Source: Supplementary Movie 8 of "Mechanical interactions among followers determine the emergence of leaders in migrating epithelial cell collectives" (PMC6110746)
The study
The authors grow confluent sheets of epithelial cells inside a confinement, lift the confinement off so the sheet can migrate into free space, and ask what determines where leader cells arise at the margin. They define a leader cell as one with a large lamellipodial structure at the front edge that moves ahead of the others.

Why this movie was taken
It tests the effect of the starting shape of the margin. MDCK cells expressing LifeAct (reports actin; contrast appears inverted, so darker would be more signal) were cultured in PDMS micro-stencils, then released. Left panel: unbiased pattern, without beaks. Right panel: beak-shaped pattern, whose highly curved tips were designed to bias leader formation at the edge. The paper used beak spacings of 75 and 300 µm; which one is shown is not stated. Free space is on the left of each panel. Scale bars 50 µm. The printed clock runs from 00:00 to 04:00, probably hours:minutes after confinement removal.

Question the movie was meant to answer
Does the initial shape of the margin affect where leader cells appear and how far apart they are?

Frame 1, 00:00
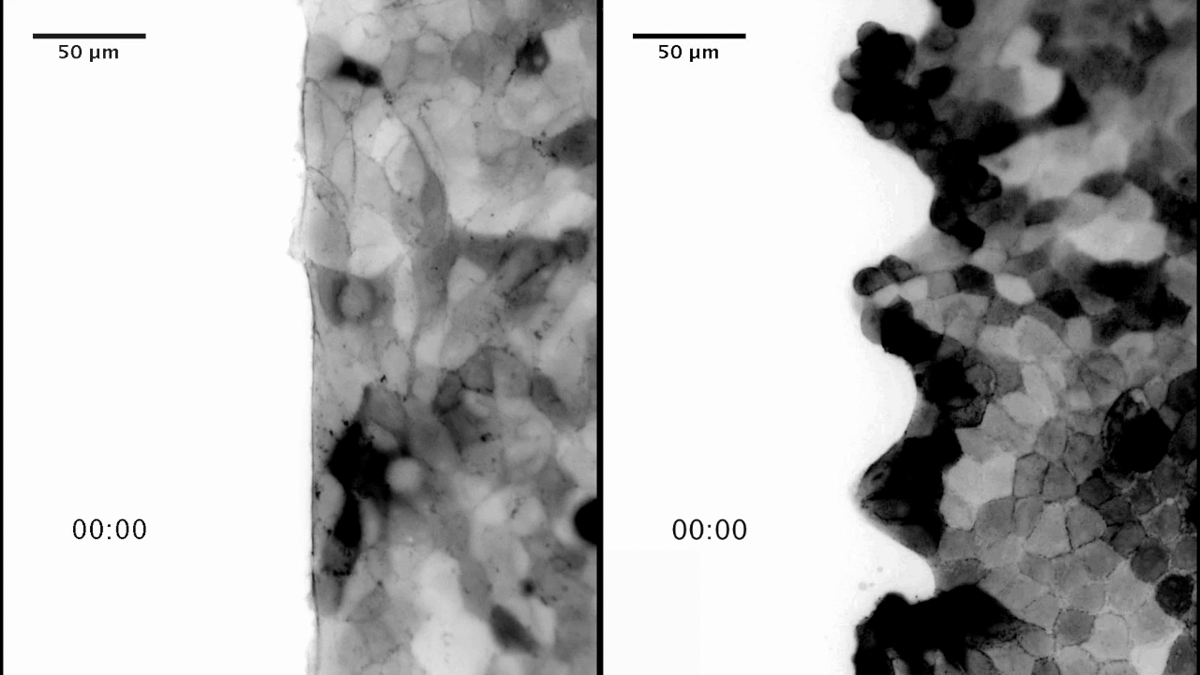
Both panels show an MDCK monolayer, an epithelium whose cells are joined by cadherin junctions coupled to actin, so that pulling by one cell is felt by its neighbours. In such sheets generally, a new free edge lets marginal cells polarize outward, push out Arp2/3-driven lamellipodia and grip the substrate, while contractile actin cables along the margin hold other edge cells back. A leader emerges where protrusion wins. The experiment asks whether margin geometry biases that contest: outward-curved tips might favour protrusion, and concave stretches might favour cables.

At 00:00 neither sheet has an obvious leader; both margins still carry the shape of the stencil. In the unbiased sheet, the front cells end along a nearly straight border, traced in places by a thin LifeAct line that could be an early cable or simply cortical actin; one cell bulges slightly. In the beaked sheet, cells fill tips roughly 80–90 µm apart, closer to the 75 µm design than to 300. Several tip cells are rounded and compact, without broad lamellipodia, while cells behind form a polygonal mosaic with junctional actin. LifeAct brightness varies greatly between cells, probably reflecting expression and cell thickness, so strong signal at the tips does not by itself mean more actin assembly.

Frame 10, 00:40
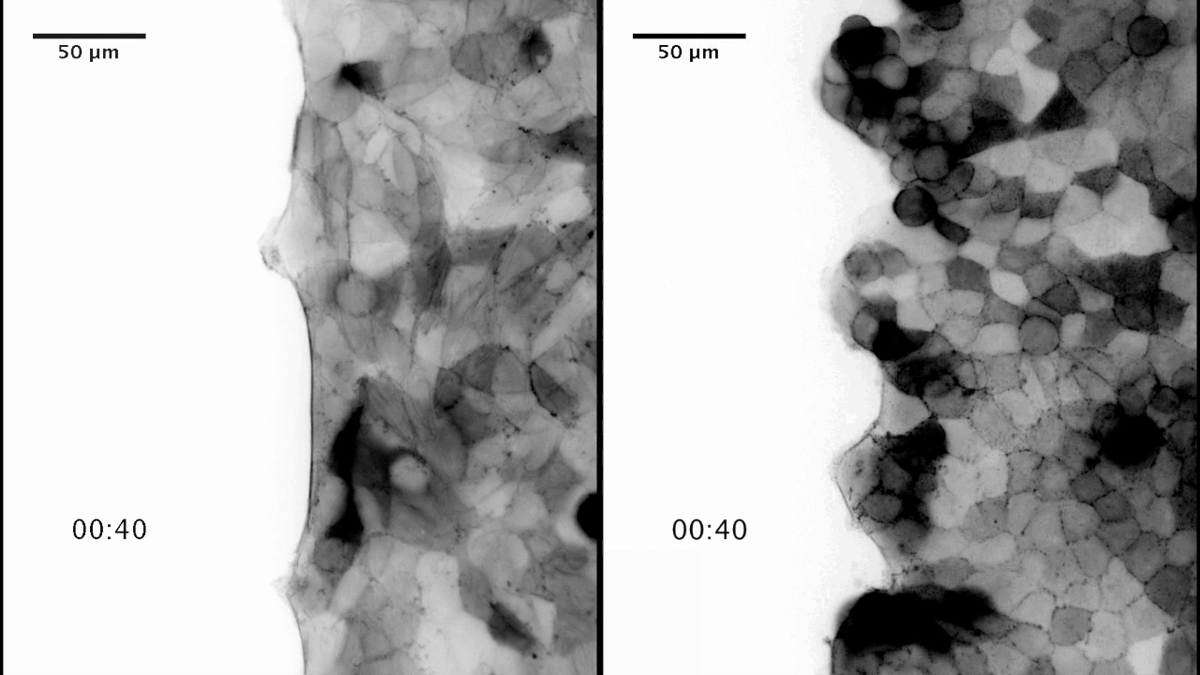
Both sheets have begun migrating, and the contest between protrusion and restraint is now visible. In the unbiased sheet, the cell that bulged slightly at 00:00 has advanced about 13 µm as a thin, ruffled protrusion, and a second protrusion has emerged roughly 150 µm along the margin. The cells between them have hardly moved. Their shared edge has drawn into a smooth concave arc with continuous LifeAct signal, which supports the cable reading over simple cortical actin, though tension is inferred. These are candidate leaders, still small.

In the beaked sheet, tip cells are spreading. The middle tips put out flat, pale fringes, probably lamellipodia, and rounded cells behind them look paler and broader, as thinning would produce, although a focus shift contributes. The notches nevertheless move faster: they advance roughly 15–25 µm against 7–11 µm at the tips, so the margin is already flattening. Known work on MDCK colonies places actin cables at concave edges and focal adhesions at convex ones (PMC10482382). A thin actin line borders one notch here, while a pale cell edge spreads into the upper one, so cable contraction and crawling may both be filling them. The tips have no speed advantage.

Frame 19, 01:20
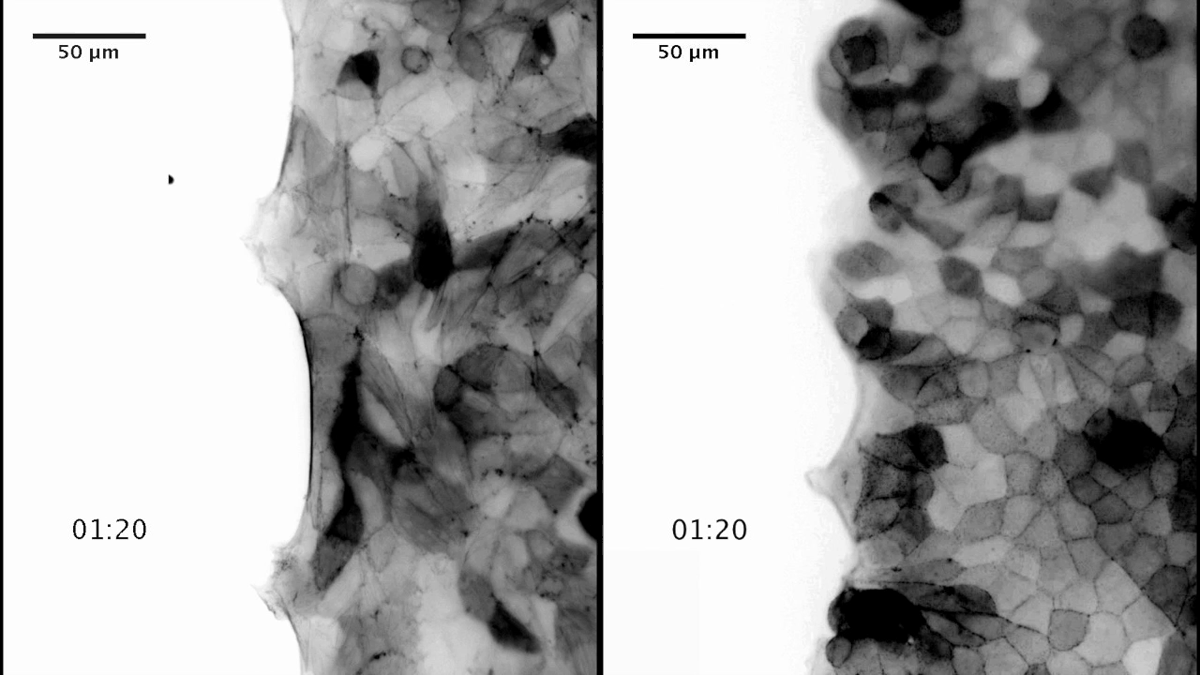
In the unbiased sheet, the two candidate leaders are consolidating while the cells between them stay held back. Both have pushed further out, by roughly 7 and 8–10 µm, and the upper one has widened into a ruffled fan, as continued actin assembly and new substrate grip would produce. They remain about 150 µm apart. The arc between them barely moved and keeps its LifeAct line, probably a cable anchored at the leaders' flanks. About 85 µm behind the upper leader, a spread follower with conspicuous actin bundles turned much darker between 01:00 and 01:20. It changed far more than the general rise in contrast, probably by contracting or thickening.

In the beaked sheet, one tip has now broken away from the general spreading: its broad front has narrowed to a pointed protrusion about 12 µm ahead, beside a smooth concave edge. The top tip hardly advanced and the bottom one moved only about 5 µm, while notches kept filling. In the upper notch, a pale cell is spreading a rounded, lamellipodium-like fringe, about 15 µm farther out than at 00:40. Protrusion is therefore not confined to tips, and outward curvature is not sufficient for leadership; the cells behind each tip may also matter. Blur in the upper half limits judgement of the other tips.

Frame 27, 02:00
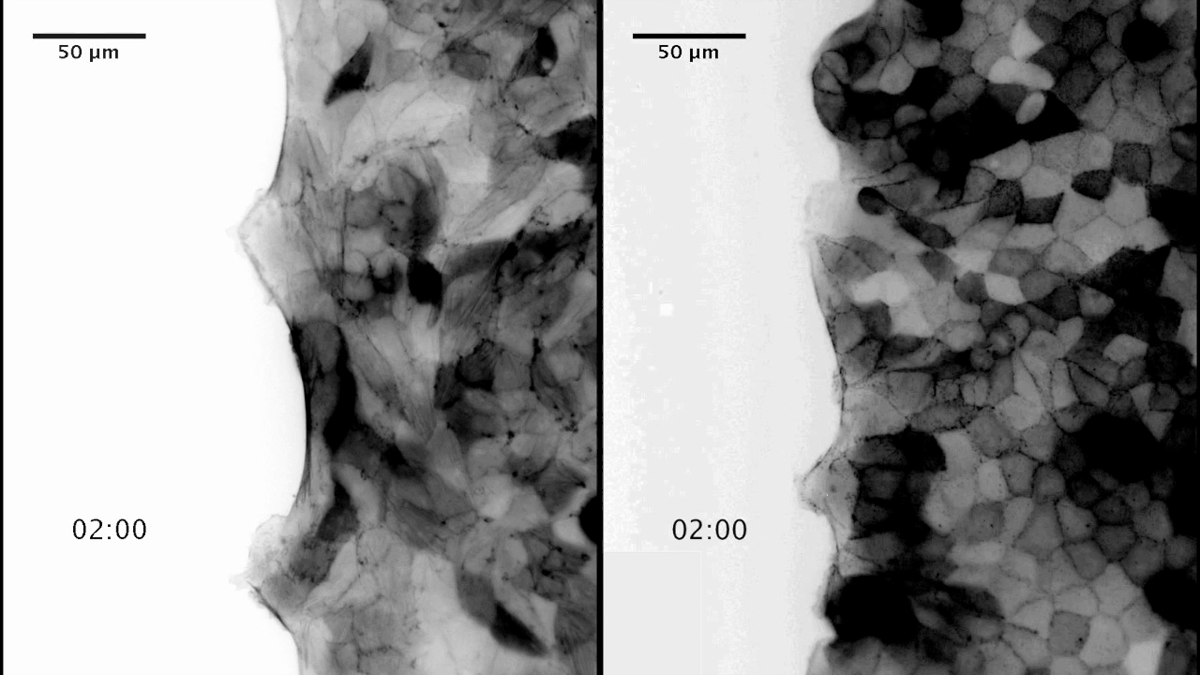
Both leaders in the unbiased sheet are now spreading sideways. The upper front moved only about 4 µm as it opened into a wide, thin triangular sheet. The lower one still advanced about 9 µm while opening from a small ruffled tip into a broad lamellipodial fan. Oblique actin bundles lie beside and behind the upper leader, probably stress fibres pulling on new adhesions. The arc between them crept forward roughly 5 µm, about as far as the upper front, but kept its LifeAct border. It therefore still protrudes little, though it is no longer fixed.

In the beaked sheet, the single pointed leader advanced about 5 µm by 01:40 and then stalled, rounding into a small fan. The notch above it filled by roughly 10 µm, more than the neighbouring tip moved, leaving a nearly straight, actin-lined margin. The pale lamellipodial lobe in the upper notch advanced about 8 µm and has drawn level with the tip below it. The original curvature is therefore fading, while top and bottom tips still barely advance. Deeper in, one cell became two small rounded cells by 01:40, probably a division. The sharper focus and darker contrast prevent reading LifeAct intensity as actin gain.

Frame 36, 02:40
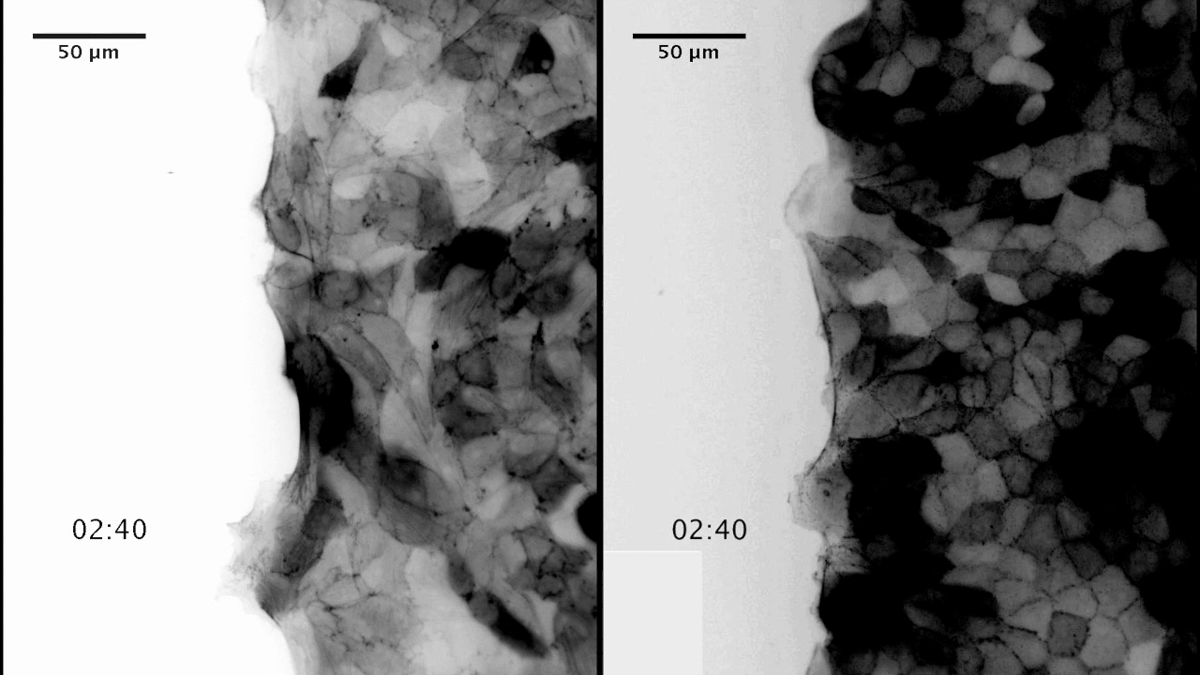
Leader status is proving reversible in the unbiased sheet. The upper leader lost its broad triangular lamellipodium and pulled back about 14 µm by 02:20, leaving a scalloped edge of smaller cells with short spikes, so its "consolidation" at 01:20 was temporary. Adhesion loss or stronger pulling from cells behind could explain this. The lower leader's tip advanced only about 5 µm, but its shoulder beside the arc pushed out about 12 µm, so it grew mainly by widening into a ragged fan. The arc beside it crept forward only a few micrometres, its actin bundles running into the fan's flank, probably a contractile anchor. Farther up the margin, previously quiet cells pushed out a pale sheet about 10–15 µm, mostly after 02:20.

The beaked sheet now has two protrusions roughly 130 µm apart. The pale cell in the upper notch pushed its rounded lamellipodial lobe out about another 10 µm, past the neighbouring tips, while the former pointed leader broadened with little advance. The smooth, actin-lined edge between them hardly moved, and the top tip stayed put. The new candidate leader thus stands where the margin was originally concave, so outward curvature is not required for leadership.

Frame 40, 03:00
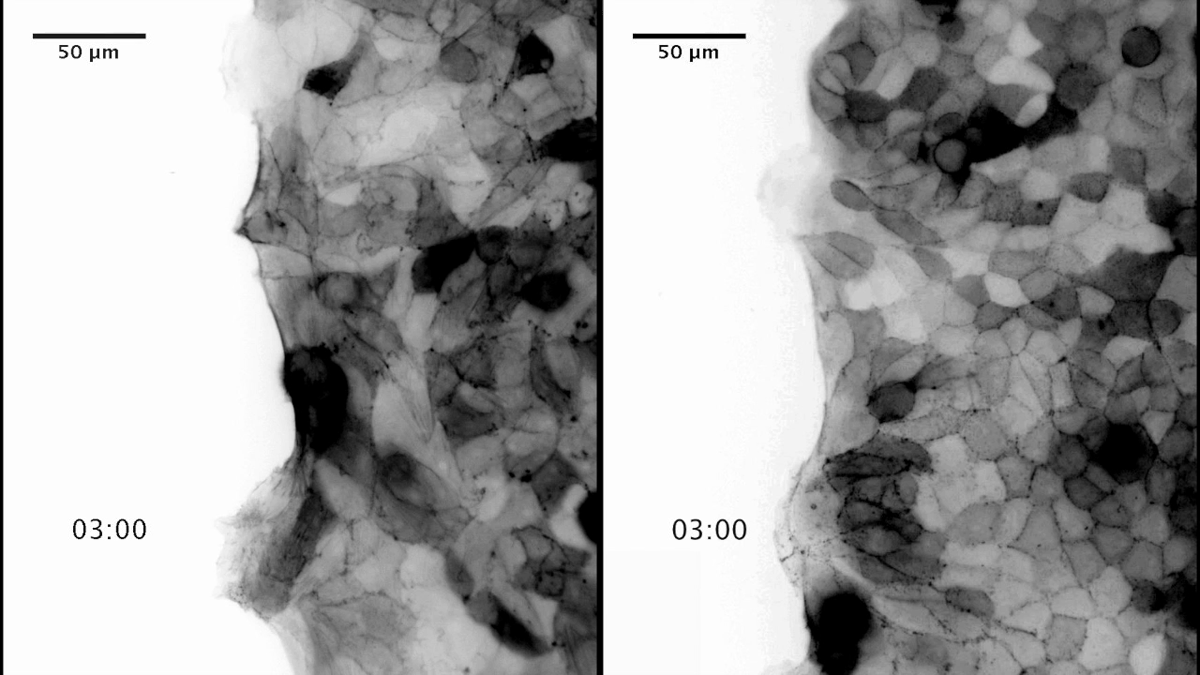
Protrusion has resumed along both margins, while the cells between leaders stay restrained. In the unbiased sheet, the cells at the far upper end of the margin, beyond the former leader, push their pale lamellipodium out roughly another 10 µm, making them a real leader candidate about 220 µm from the lower one. The retracted former leader's region advances again by about 10 µm, but as an actin-rimmed point between concave edges, probably an adhesion pulled from both sides rather than a restored fan. The lower leader advances only a few micrometres as its lamellipodium broadens.

In the beaked sheet, both protrusions are now clear leaders: the upper lobe gains about 12 µm, and the lower one about 7 µm while fanning out. The smooth edge between them barely moves, consistent with a cable, and the top tip again stays put. Deeper in, one spread cell has rounded up and darkened relative to its neighbours, possibly entering mitosis. The paler display prevents reading this as general actin loss.

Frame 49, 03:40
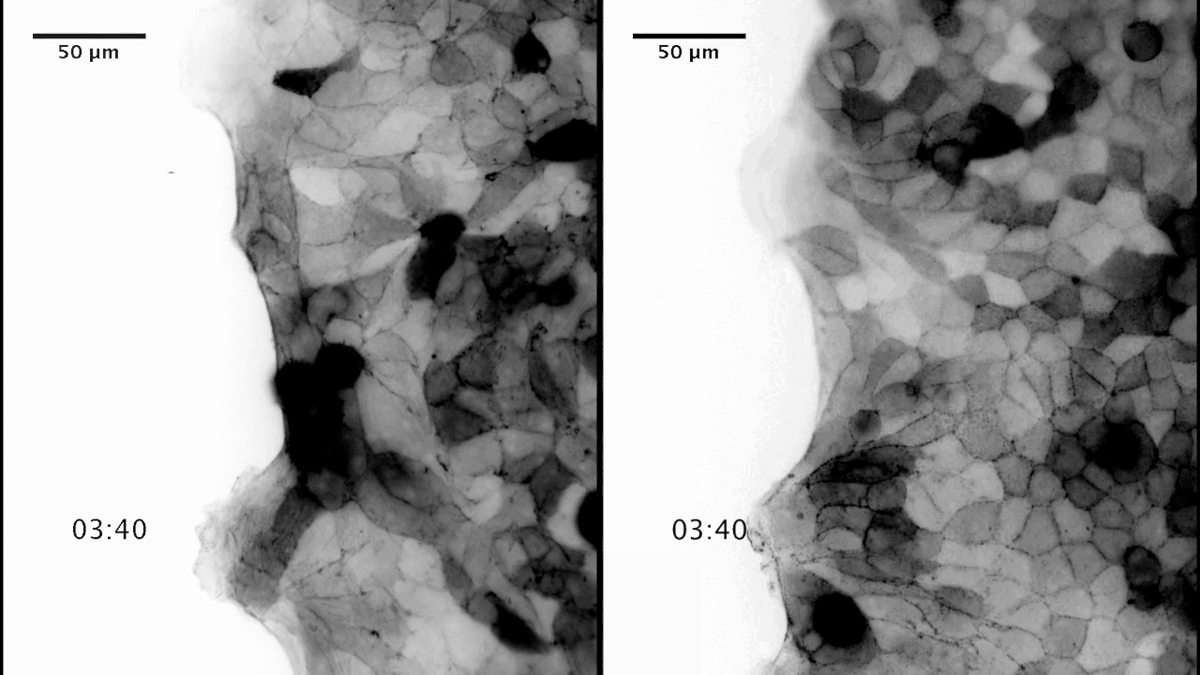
The protrusion-and-restraint pattern is sharpening in both sheets. In the unbiased sheet, the upper leader advances about 10–15 µm as a broad, pale lamellipodium and the lower one about 10 µm, now roughly 200 µm apart. Between them, the former leader is being absorbed. A cell behind its actin-rimmed point rounds by 03:20, while the concave edge above fills by about 10 µm, leaving a blunt corner. The lower arc advances about 5 µm, half as far as the leader beside it, consistent with a tensioned cable that slows rather than stops it. A second cell beside the strongly labelled arc cell becomes compact and much darker by 03:40, probably by contracting or thickening. Deeper in, neighbours begin converging like a rosette on another dark cell.

In the beaked sheet, the lower leader gains about 13 µm, with elongated, actin-rich followers converging behind it, probably through junctional pulling. The upper lobe gains about 9 µm and widens. They now stand nearer 155 µm apart, and the arc between them deepens because it stays put. Beyond the lower leader, a third pale sheet, cut off by the field edge, pushes out about 10 µm. The rounded cell noted earlier gives way to two smaller profiles, suggesting division, though loss by extrusion is not excluded.

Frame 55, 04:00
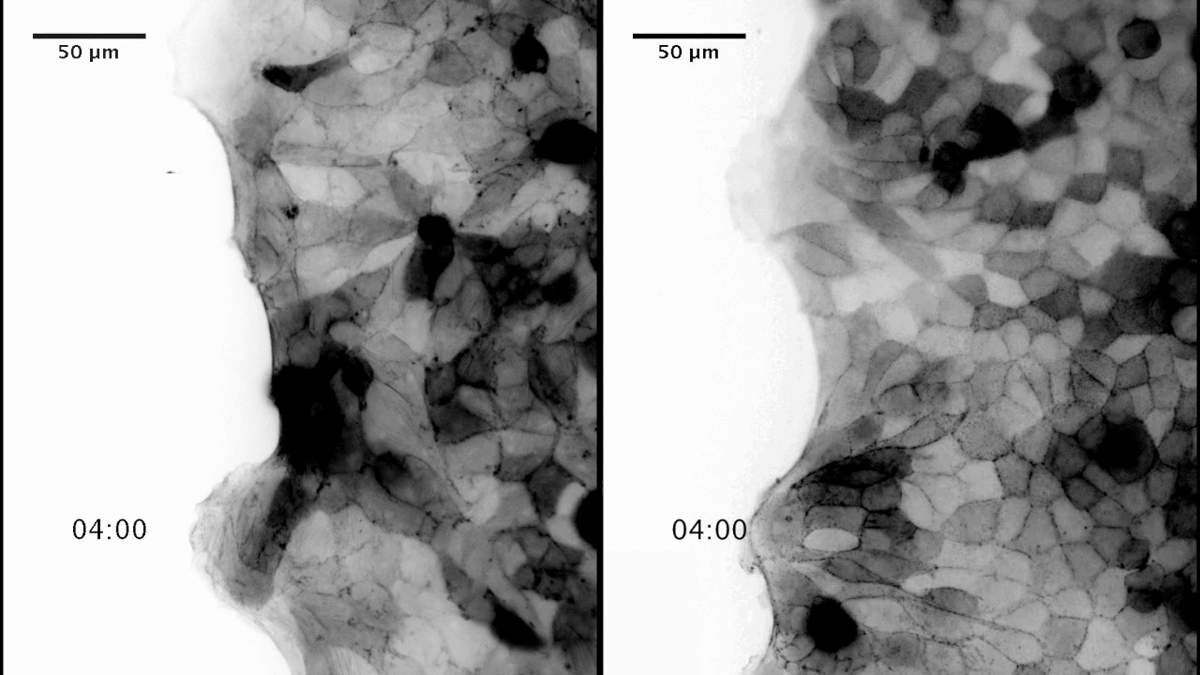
By 04:00 the leaders still hold the contest, but they now differ in how they grow. In the unbiased sheet, the upper leader gains about 7 µm at its front. The lower leader's tip gains only about 3 µm, but its shoulder beside the arc pushes out about 8 µm and its ragged fan smooths into a rounded lobe. The former leader's corner is nearly smoothed away as cells below it creep forward a few micrometres, so its domain has been absorbed into one long, actin-bordered edge. The second dark cell in the arc loses its compact shape for a smaller, irregular profile, leaving respreading, division or extrusion possible. Deeper in, the dark cell at the centre of the rosette has become rounder and more compact, possibly an early extrusion.

In the beaked sheet, the upper lobe gains about 5 µm. The lower leader's tip gains little, but cells just below it advance about 6–9 µm, and the third sheet at the field edge also pushes on. The arc between the two main leaders stays put. These stand about 155 µm apart, from tips 80–90 µm apart, which suggests spacing set partly by mechanical coupling rather than curvature alone. The cut-off third protrusion, less than half that distance away, and the single sheet per shape limit this.

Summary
In an MDCK sheet, junctions coupled to actin make each cell feel its neighbours' pull. After release, edge cells that protrude and grip the substrate compete with restraint from neighbours, which probably includes contractile cables along the margin.

In the unbiased sheet, two small leaders about 150 µm apart formed by 00:40–01:20, flanking an actin-lined arc. The arc barely moved until 01:20 and then crept forward at about half the lower leader's pace or less. The lower leader built a broad lamellipodium and persisted. The upper one spread at 02:00, had retracted by 02:20, and was absorbed into the edge after 03:00. Quiet cells farther up took over from 02:20–02:40, so the final leaders stood about 200 µm apart.

In the beaked sheet, notches advanced about twice as fast as tips at first, and little of the original shape was left by 02:00. One tip produced a leader from 01:20, which stalled and then broadened. A cell in the upper notch spread a lamellipodial fringe from about 01:00, drew level with the tips by 02:00 and became the second leader by 02:40–03:00. By 04:00 the two led about 155 µm apart, with a new concave edge between them that stayed nearly still. A third sheet was pushing out at the edge of the field.

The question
Initial shape did not dictate where leaders appeared or how far apart they were, and collective behaviour largely overrode it. At 00:00 the tips are roughly 70–90 µm apart. One tip yielded a leader (01:20–04:00), the top tip stayed put, and another tip was absorbed into the restrained arc. The second leader grew out of a notch (compare 00:00, 01:00 and 02:40), although known work on MDCK colonies places cables at concave edges and adhesions at convex ones (PMC10482382). The final spacing, about 155 µm (04:00), did not copy the tip spacing. It was of the same order as in the straight sheet, about 150 µm early and 200 µm late. This fits spacing set partly by mechanical coupling behind the edge. A weak early bias toward tips is not excluded. The evidence is limited: one sheet per shape, about 300 µm of margin and two full leaders each, a third protrusion cut off by the field, no 300 µm beak comparison, and no force measurement.

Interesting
1. A leader was lost and replaced (02:00–03:00, unbiased sheet). Leader status may depend on continuing support from followers rather than on a fixed cell fate. The retraction is clear; the cause is unknown. A follower about 85 µm behind it had darkened and become compact from 01:20–01:40, but no link is shown. Traction and monolayer stress mapping, with laser ablation of cells behind a leader, would test this.

2. Cells in the arc beside the lower leader became compact and strongly labelled (02:40–04:00). They may be contracting and anchoring the cable, or merely thickened by crowding. Confidence is low, because LifeAct brightness follows cell thickness and expression. A volume marker, phospho-myosin staining and cable ablation with recoil measurement would separate these.

3. Well behind the unbiased margin, first one cell (01:20) and then its neighbour (02:40) became dark, and from 03:20 to 04:00 surrounding cells converged like a rosette on a compact dark cell. This could be extrusion of a dying or crowded cell, repeated contraction, or a cell rounding for division. Confidence is moderate for the rosette and low for its cause. Longer z-stack imaging with caspase and histone reporters would decide.

